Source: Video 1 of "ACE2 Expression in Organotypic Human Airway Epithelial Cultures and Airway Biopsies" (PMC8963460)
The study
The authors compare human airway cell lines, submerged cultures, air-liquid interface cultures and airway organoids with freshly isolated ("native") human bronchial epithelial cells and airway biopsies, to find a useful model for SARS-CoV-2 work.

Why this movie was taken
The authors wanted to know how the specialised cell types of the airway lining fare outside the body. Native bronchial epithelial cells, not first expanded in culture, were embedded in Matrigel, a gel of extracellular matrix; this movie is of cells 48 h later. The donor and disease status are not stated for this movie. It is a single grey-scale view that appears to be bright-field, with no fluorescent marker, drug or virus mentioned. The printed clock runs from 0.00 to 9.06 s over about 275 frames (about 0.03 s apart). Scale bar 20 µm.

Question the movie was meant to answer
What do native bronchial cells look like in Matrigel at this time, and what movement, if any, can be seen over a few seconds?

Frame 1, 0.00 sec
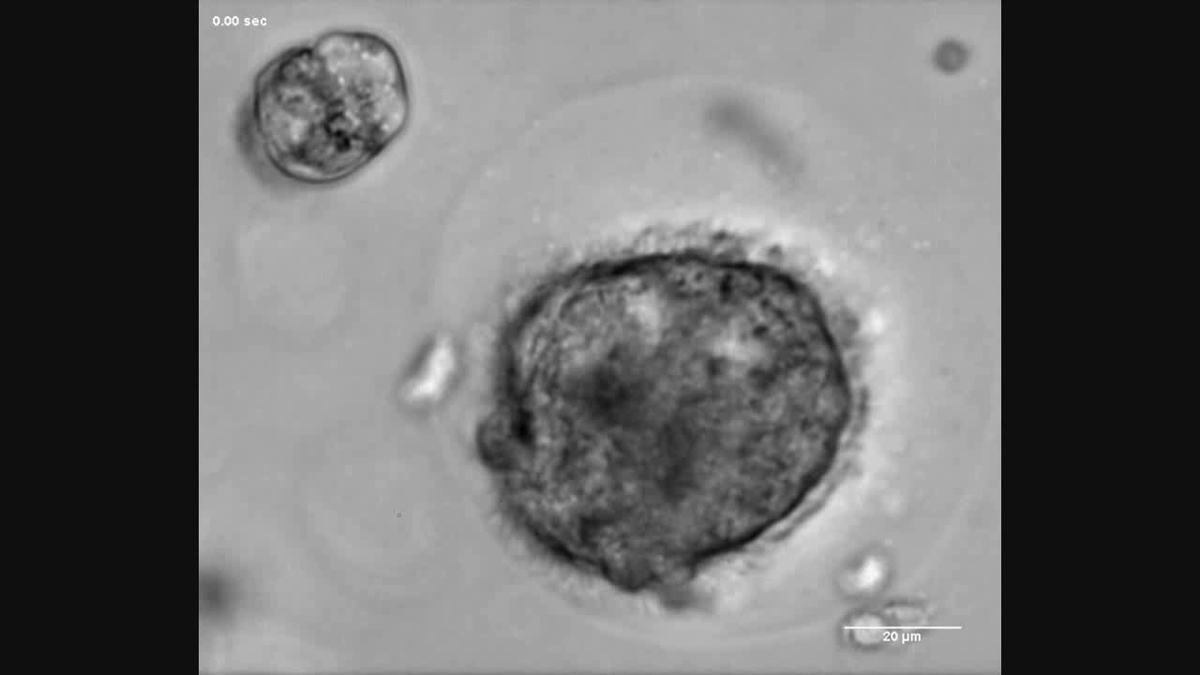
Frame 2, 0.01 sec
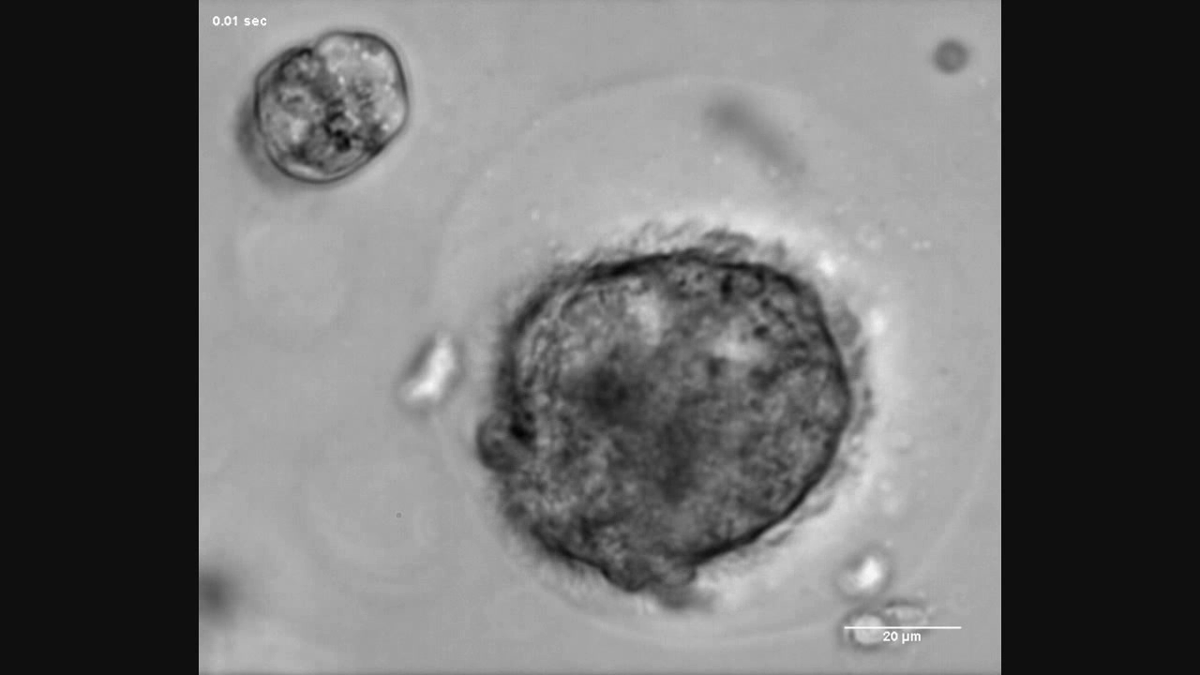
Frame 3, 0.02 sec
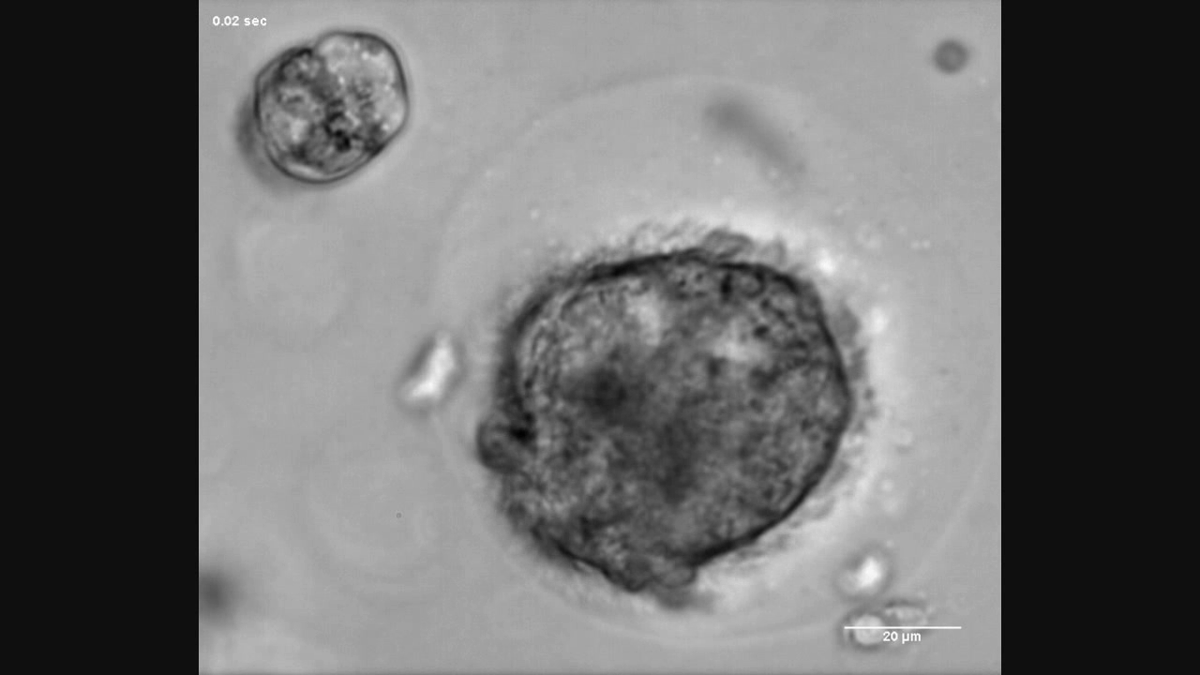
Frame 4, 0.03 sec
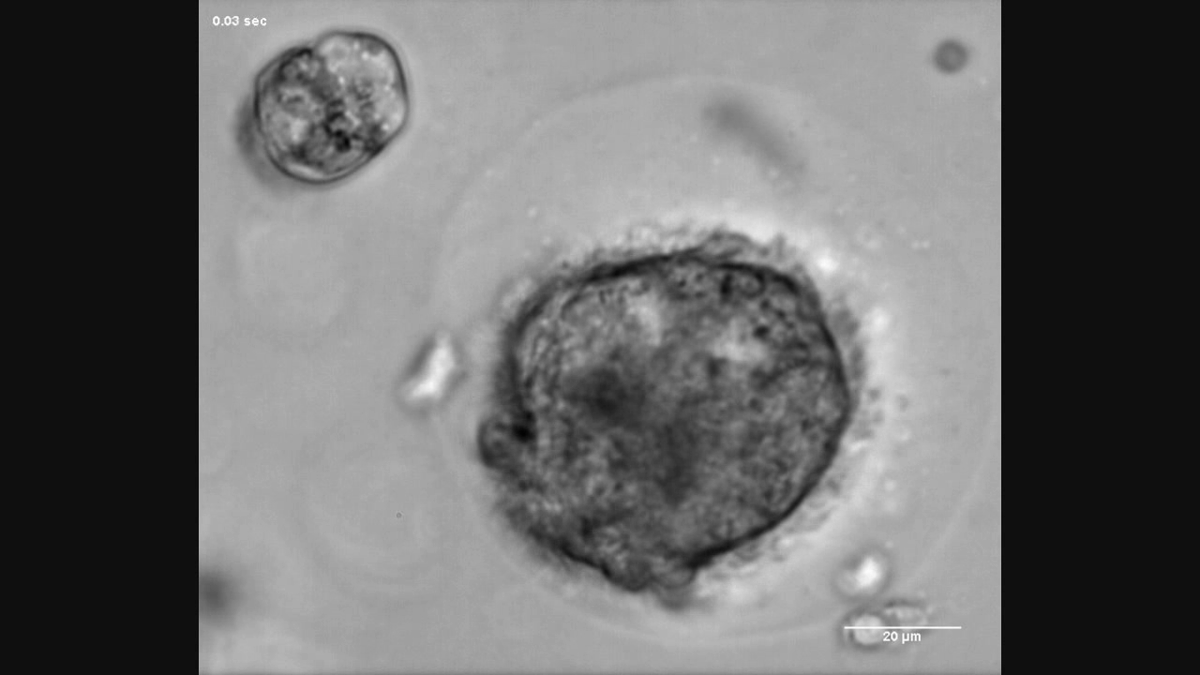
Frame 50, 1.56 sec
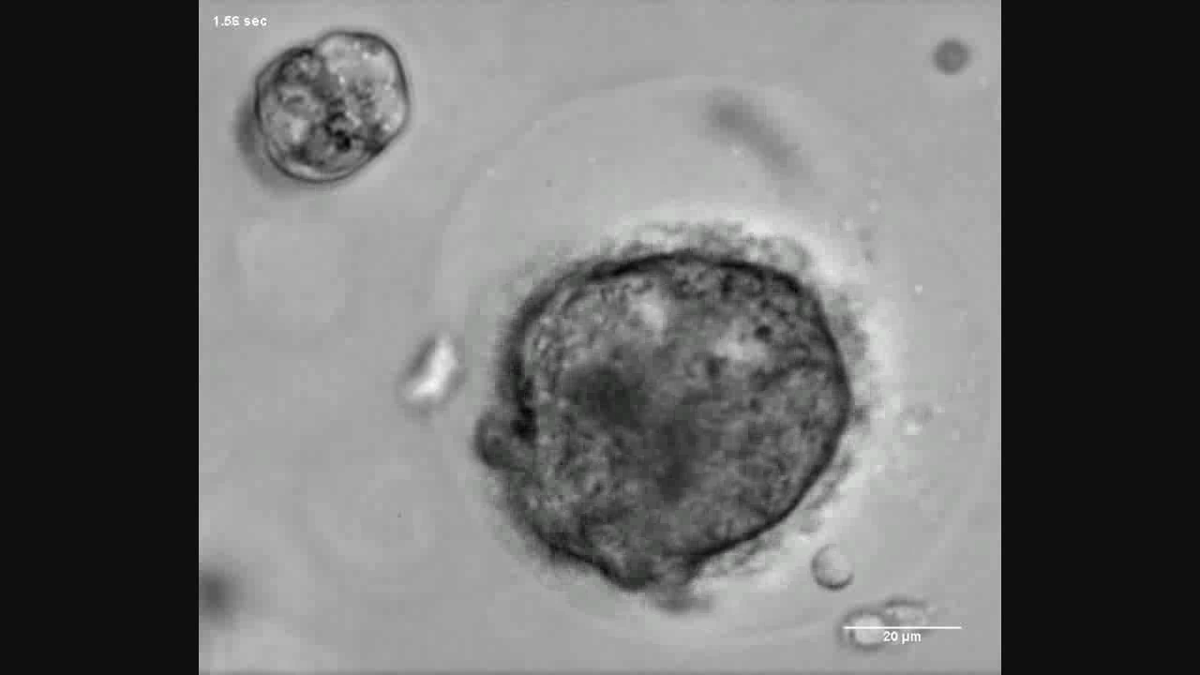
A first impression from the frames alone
Working apical surface faces outward inside Matrigel, possibly kept that way by the fluid pocket. Seen: beating cilia cover much of the outside and no clear central lumen is visible. Established: airway cells need many days to weeks to build motile cilia from undifferentiated cells, while epithelia contacting basement-membrane gel usually place their basal side against it. Inference: at 48 h these cilia were most likely inherited from the native tissue, and a fragment curled with its lining outward. The pocket would keep the apical face off the gel and so remove a cue for polarity reversal. The paper's 14-day movie still shows some outer-edge beating, which would fit incomplete reversal, although it is not the same cluster.

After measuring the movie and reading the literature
Fresh human airway cluster keeps outward cilia in gel
Two days after fresh human airway cells were put into a gel, the one cluster filmed was still beating cilia outward around most of its edge, as airway brushings are known to do in liquid; whether the fluid pocket around it keeps it that way was not tested.

First, what could not be tested: the movie is nine seconds of one native cluster without markers, so neither the origin of its cilia nor the role of the pocket can be shown from it.

What is seen is outward beating around most of the edge. In 17 of 24 sectors just outside the cell border the motion has a clear rhythm near 8.7 Hz; the gel and an unciliated cluster in the same field do not (0% and 3% of pixels in band). Aliasing is not excluded at about 30 frames per second. Seven sectors, mostly at the left and lower left, are unclear, and there the strongest motion can lie inside the border. No lumen is resolved, but pale patches inside leave this open.

The likeliest reading is inherited cilia on a fragment that curled outward. The paper used unexpanded cells, shows cilia on them before culture, and says the embedded cells did not proliferate. Bronchial brushings roll into cilia-out spheroids within a day in liquid (PMC2214730), and nasal ones do so without making new cilia (PMC5364668). What remains new is that outward state in one native cluster inside Matrigel, with a fluid pocket.

The pocket is real and lopsided: 20-30 µm above and only a few micrometres at the lower left. Clear beating is found in 15 of 16 wide-side sectors and 2 of 7 thin-side ones. This coincidence fits the reader's idea, but equally fits beating that opened the gap, or a left side that is out of focus or poorly ciliated. Against a wide pocket being required, two thin-side sectors still beat clearly, and two other movies beat outward with no visible pocket: 3 of 24 sectors at day 14 and 11 of 24 in a cultured organoid. A thin film could exist in all of them, so true gel contact was never observed.

The day-14 movie does not show incomplete reversal. Its outer beating is limited and no clear inward ciliary field is resolved. Loss of cilia, partial inversion and an out-of-focus lumen all fit, and it is another cluster.

The authors report the persistent cilia but not their direction in native clusters; in cultured organoids they describe cilia facing both ways and point to gel remodelling. In a degradable gel, others propose that empty space lets the apical face turn outward (PMC10762242).

Verdict: outward cilia confirmed for most of one cluster, inheritance likely, pocket as cause untested. Filming clusters from embedding, with labelled gel and with cilia stopped, would decide it.

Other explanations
(a) Pocket as consequence: beating or flow widened the gap, or medium was trapped around the clump as the gel set; about 55% as origin. FOR: particles move inside the wall, the cavity is off-centre, and wide gap goes with strong beating. AGAINST/untested: time order not seen; trapping alone does not predict that match.
(b) Orientation kept for other reasons, such as post-mitotic tightly joined sheets that do not invert in this gel; about 60%, overlaps with (a). FOR: outward beating at day 14 in Video 2. AGAINST: only 3 of 24 sectors there, and a different cluster.
(c) Partial inversion by day 14 (first reader); about 15%. Outside beating in Video 2 is reduced, as inversion would predict, and weak motion inside reaches SD 1.23 against 0.49 background. But no clear inward ciliary field is resolved; loss of cilia or out-of-focus luminal cilia fit equally. Two different clusters cannot show a change.
(d) New outward cilia within 48 h; under 5% (3-6 weeks for ciliogenesis per PMC5364668).
(e) Artefact; under 2% for the 17 clear sectors (gel 0%, unciliated cluster 3% in band). For the 7 weak sectors, light scattered from out-of-focus cilia is a live possibility.

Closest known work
NEAREST: PMC2214730 (opened). Bronchial brushings form cilia-outside spheroids within 24 h, kept to 8 days. Same tissue and orientation; differs in being free-floating. What is left as new: the same outward state seen in one native cluster embedded in Matrigel at 48 h, with a lopsided fluid pocket.
PMC5364668 (opened): nasal brushings, cilia outside in 1-5 days, no ciliogenesis, 9.2-9.3 Hz, 16 days; no gel.
PMC10762242 (opened): nasal organoids turn apical-out as a hydrogel degrades; authors propose empty space allows it. Nearest to the pocket idea; progenitor-derived, over weeks, different gel.
PMC8647008 (opened): some dense organoids grown in BME have cilia on the outside; cultured and differentiated cells.
PMC11714201 (opened): apical-out airway organoids with beating cilia in reduced matrix (5% Matrigel), passaged cells.
PMC6391775 (opened): ECM removal or β1-integrin block reverses gut enteroid polarity; not airway.
PMC9089294 (not opened): ECM-free apical-out airway organoids.

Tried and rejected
My earlier statement that every sector beats at the outside is withdrawn: it used the peak at any radius, which on the left falls inside the edge. The periodicity test outside the edge gives 17 of 24. My earlier use of thin-side SD as proof of beating is narrowed to 2 of 7 sectors. Fixed-radius band power had weak contrast on the left (1.2-1.6 times the control band at 195-240°), which also speaks against strong beating there. Automatic thin-side wall fit mostly found the halo. Drift, rotation and duplicate frames rejected as causes. The first 10 ms frames are too few to settle aliasing. Video 2 has 7 near-duplicate frame steps and mixed peaks, so its frequency is not used. Searches for native ciliated fragments in Matrigel with a pocket gave no direct match, but they cover only titles and abstracts.

